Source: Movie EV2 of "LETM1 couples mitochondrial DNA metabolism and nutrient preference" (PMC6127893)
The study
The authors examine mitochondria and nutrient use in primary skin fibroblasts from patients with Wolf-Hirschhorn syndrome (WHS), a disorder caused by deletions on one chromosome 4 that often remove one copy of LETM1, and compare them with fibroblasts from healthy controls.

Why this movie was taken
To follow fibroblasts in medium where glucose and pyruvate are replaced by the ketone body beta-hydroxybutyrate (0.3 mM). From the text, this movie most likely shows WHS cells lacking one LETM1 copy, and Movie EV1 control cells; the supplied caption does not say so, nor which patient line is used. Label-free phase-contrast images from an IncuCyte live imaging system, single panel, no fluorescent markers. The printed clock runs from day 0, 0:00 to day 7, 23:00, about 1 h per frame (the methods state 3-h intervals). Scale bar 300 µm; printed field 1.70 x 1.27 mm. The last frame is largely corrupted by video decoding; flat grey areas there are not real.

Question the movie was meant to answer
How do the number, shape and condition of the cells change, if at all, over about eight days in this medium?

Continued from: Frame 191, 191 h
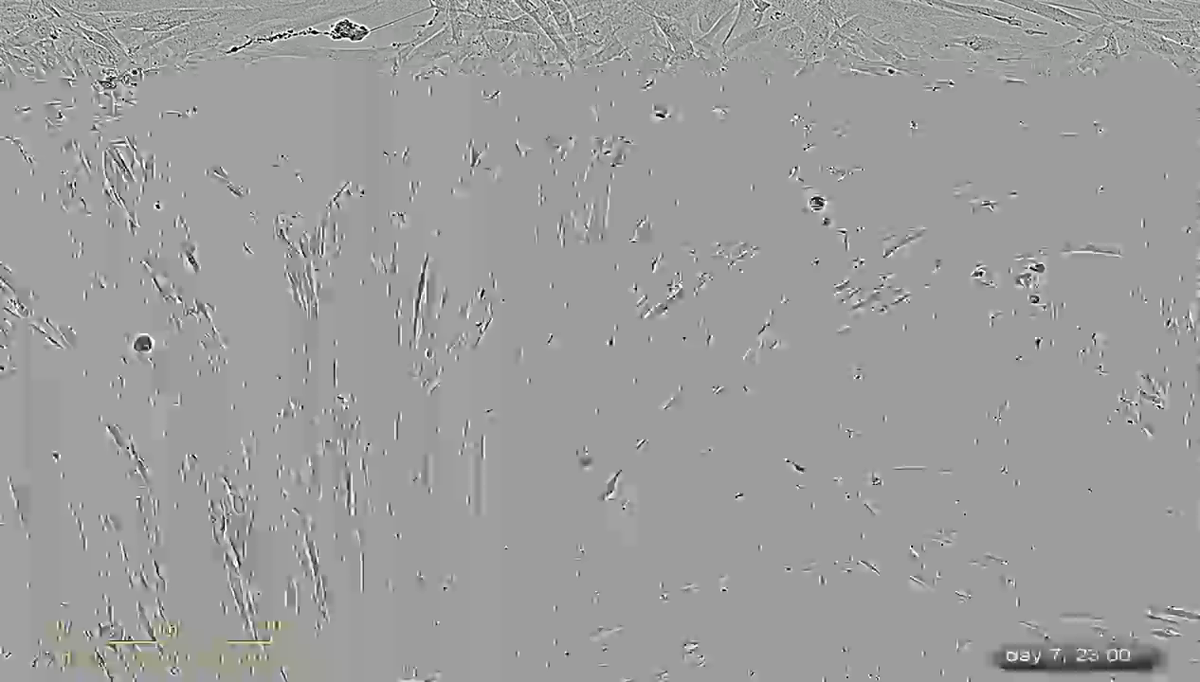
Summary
These skin fibroblasts, probably WHS cells with one LETM1 copy, probably use actin protrusion, integrin adhesion and actomyosin contraction to spread, crawl and align, all at the cost of ATP. (Times follow the frame labels; from 53 h the printed clock mostly reads 1 h later.) At 0 h most were round or disc-shaped; by 5 h most had spread, and by about 17-29 h neighbours lay in parallel streams. From 61 to 77 h, spindles joined into a cord across the sparse region. By 102 h, cells had filled most open dish into a near-continuous sheet, and by 114-118 h the cord's descendant band had opened into a fan.

The cells divided from the first day: single cells rounded and became two at 17-20, 23-25, 34-37, 61-62 and, most clearly, 135-137 h. Rounding almost stopped from about 101 to 124 h, then returned and was most frequent at about 135 h and 180-189 h. Scattered cells blebbed, stayed rounded or detached, probably dying, as at 136-138 h and 151-171 h. Streams still held at 189 h; at 191 h only a strip can be judged.

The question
Shape is clear: cells go from discs to spindles (5 h), streams (29 h) and a near-continuous sheet (102 h) that persists to 189 h. Condition is fairly clear: most stay spread and motile, with scattered deaths; no more than about ten compact cells are seen at once after the first ten hours. Number is only partly resolved: divisions and rising cover mean some growth, but overlapping cells cannot be counted.

The companion movie, most likely the controls, differs sharply. Its cells start sparser, gain cover faster and form a sheet by about 102 h, but from about 105 h they round up, reaching roughly 250 compact bodies by 141 h, and little spread sheet is left by 146 h. If the genotypes are as supposed, WHS cells survive this medium and control cells do not. In other work, lowering LETM1 inactivates pyruvate dehydrogenase and reduces pyruvate oxidation [PMC8012663], so these cells may already rely less on glucose; that link is an inference. One field per condition, different starting densities, unstated lines and no ketone-free control limit the conclusion.

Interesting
1. The companion cells grew faster and then collapsed, while these grew modestly and survived. Faster growth may have exhausted other nutrients, or glucose dependence may have killed them; the movies cannot say. Equal seeding, with and without beta-hydroxybutyrate, in patient, control and LETM1-restored cells, would separate these.

2. Rounding nearly stopped for a day, then returned. The lull, which I am fairly sure of, and the companion collapse both began soon after imaging skipped an hour near 100 h, so a medium change or plate handling could have triggered both; that is a guess. A recorded feeding schedule and EdU pulses would test it.

3. One cell stayed round from 151 h, then abruptly turned pale by 171 h. Mitotic arrest followed by membrane rupture could explain this; the death is likely, the arrest a guess. Histone-GFP with a membrane-impermeant dye would test both steps.

4. The cord formed end to end (61-77 h), broadened and became a fan, as if early cells templated later order. The sequence is well supported; matrix guidance is speculative. Reseeding cells on the decellularized matrix would separate matrix from cell-contact cues.

